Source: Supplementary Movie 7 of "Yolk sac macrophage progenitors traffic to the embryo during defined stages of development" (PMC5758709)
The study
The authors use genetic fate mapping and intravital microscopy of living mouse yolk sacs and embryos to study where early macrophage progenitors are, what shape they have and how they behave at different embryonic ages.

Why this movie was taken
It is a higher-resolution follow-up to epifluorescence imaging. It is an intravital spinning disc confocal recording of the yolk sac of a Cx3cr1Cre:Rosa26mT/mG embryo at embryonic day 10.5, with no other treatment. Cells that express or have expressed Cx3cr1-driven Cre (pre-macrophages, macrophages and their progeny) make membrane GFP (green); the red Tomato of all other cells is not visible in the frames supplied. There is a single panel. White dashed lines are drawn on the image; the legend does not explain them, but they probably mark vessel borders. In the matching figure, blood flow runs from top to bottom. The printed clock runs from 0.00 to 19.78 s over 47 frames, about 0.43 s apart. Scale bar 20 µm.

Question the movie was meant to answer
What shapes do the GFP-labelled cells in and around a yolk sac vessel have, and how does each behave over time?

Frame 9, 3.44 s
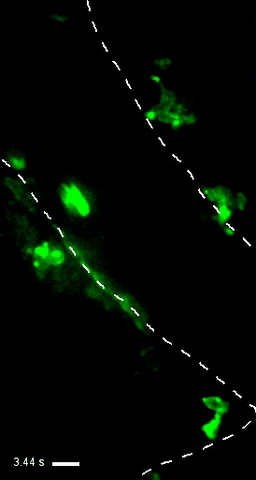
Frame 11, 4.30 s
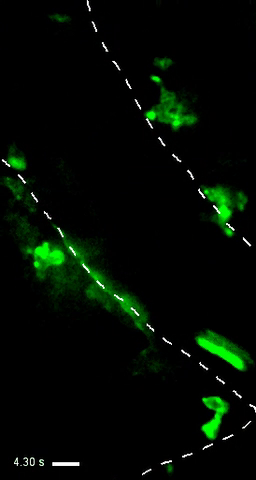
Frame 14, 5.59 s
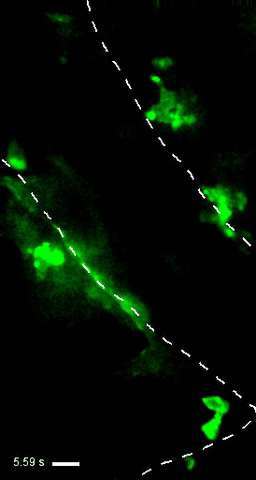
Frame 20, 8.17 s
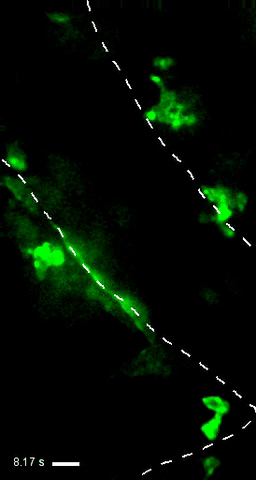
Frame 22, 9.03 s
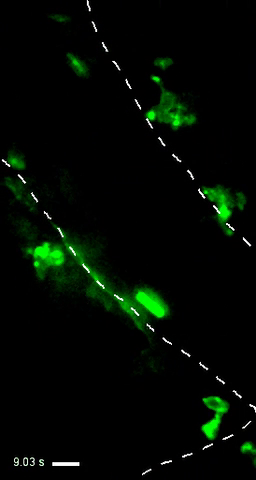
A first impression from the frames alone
Two different labelled cells pause at nearly the same spot in the neighbouring vessel. The first small cell holds just across the border from the two-lobed macrophage (about frames 17-20), then jumps on. About 7 s later a second, round, bright-rimmed cell enters, slows and almost stops at essentially the same place (frames 36-37), then is gone in one interval. The notes treat these as separate events. A shared pause site suggests either a local low-flow pocket near the vessel junction or a patch of wall that captures cells, perhaps conditioned by the adjacent macrophage. Two cells are few, so chance and the cardiac phase remain possible.

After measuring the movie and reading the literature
Shared pause spot for two cells is unproven
Two glowing young macrophages slowed at almost the same spot in a small yolk sac vessel, but one of them stopped more firmly at other places and the other only slowed for a moment while blood next door was also slower, so two cells give no good evidence of a special sticky spot.

The first reader proposed that two labelled cells pause at almost the same place in a neighbouring channel, marking a low-flow pocket or a capturing patch of wall. The test that would decide this, following unlabelled blood or a tracer in the branch, cannot be run on this movie. The tests that could be run do not favour a special spot.

The slowing is real in 2 of 2 cells. The first creeps at x 207-210 in frames 18-20, and the second moves only 3 px between frames 36 and 37 at x 209-212. Fixed tissue drifts by about 0.4 px at most.

The first cell's path weakens the shared site. It holds firmly at x 190 in frames 13-16 and x 247 in 22-26, and an object at x 250 then stays to the end, about 8 s. At a strict limit of 1.5 px per frame the pause at x 209 is not a hold for either cell; at 3 px it is one of three for cell 1, plus the edge stop. A random second stop would land within 4 px of one of the first cell's stops in 21-38% of draws. I infer, without proof, that the edge object is the first cell, since nothing was at the edge before. Its mean speed of about 13 µm/s resembles the rolling cells the authors plot, and its trailing tail fits tethering; adhesion itself was not tested.

The second cell decelerates, 44, 23, 5 µm/s, has no tail and is gone one frame later, apart from a faint smudge that may be the cell out of focus. In frames 35-37, 3 of 3 main-channel steps were slow (87-113 µm/s), against 4 of 4 comparison steps at 173-212. Two results go against flow as the whole cause: the second cell was already slow at 34-35 while the main channel ran at 201-249 µm/s, and one slow step lies closer to the border than any comparison. A local flow pocket therefore stays possible. A macrophage-conditioned patch has least support.

A general halt of blood does not explain the first cell either: it jumps while the main channel is nearly empty and holds again after bright cells return.

Shared sites could not be tested in any of the five other movies opened; single arrowed cells hold and move on in two.

The source paper, the nearest known work, already reports rolling and transient re-adhesion with meaning unknown. Fig. 3b crops this branch out and Supplementary Fig. 1 plots no stopping positions. Favoured arrest sites are known in inflamed vessels. What is left is a chance-compatible overlap of two cells.

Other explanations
1. Local low-flow pocket near the junction: about 20%. For: 2 of 2 cells slow here, near the wedge apex, and cell 2 slows more than the main channel does. Against: cell 1's firmest holds are 20 px upstream and about 40 px downstream; branch flow is unmeasured.
2. Adhesive patch beside the two-lobed macrophage: about 5%. For: both pauses lie opposite it (x about 209). Against: 0 of 2 cells meets the 1.5 px hold limit there; centres are 13-16 µm from the border, against 6.6 µm in cell 1's hold at frames 13-16; cell 2 is round, about 15 µm across, without a tail. Adhesion was not tested.
3. Flow pauses alone explain both: about 13%. For: few bright flowing cells and steady tissue focus in frames 13-20 (range 6 in an 8-frame window, permutation p = 0.009); slow main-channel steps in 35-37. Against: one faint object moves at 74-82 µm/s in frames 14-16, cell 1 jumps 14 px at 16-17, holds again in 22-26 and the edge object stays put through later flow.
4. Stage drift, repeated frames or tracking error: under 2%.

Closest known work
Nearest: PMC5758709 (source; passages and figures opened): same cells and vessels, rolling and transient re-adhesion reported. Left as new: only the near-overlap of two slowing positions, which is untested. PMC7858264 (passages opened): fetal yolk sac imaging, some rolling and adherent leukocytes without stimulus, attributed to mild surgical inflammation; no shared sites in the passages read. PMC6008471 (passages opened): leukocytes arrest preferentially at vessel expansions; inflamed vessels and microfluidics, not embryo. PMC4138559 (passages opened): yolk sac blood-cell velocity imaging; no macrophage arrest. PMC9672103 (search abstract only): mast-cell exit hotspots. PMC3713423 (not available): known by citation only.

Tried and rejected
Automated tracking in Movies 3 and 9: few tracks, mostly jumps between fixed cells, 98 of 455 and 63 of 525 near-duplicate frames; not used for or against. Pulse period from fixed-cell brightness: strongest peaks 0.10-0.15 Hz, probably aliased by 0.43 s sampling, so no phase assigned. Flow dip as the full cause of cell 2's slowing: rejected after the 34-35 step was added. Tissue drift as cause: too small.

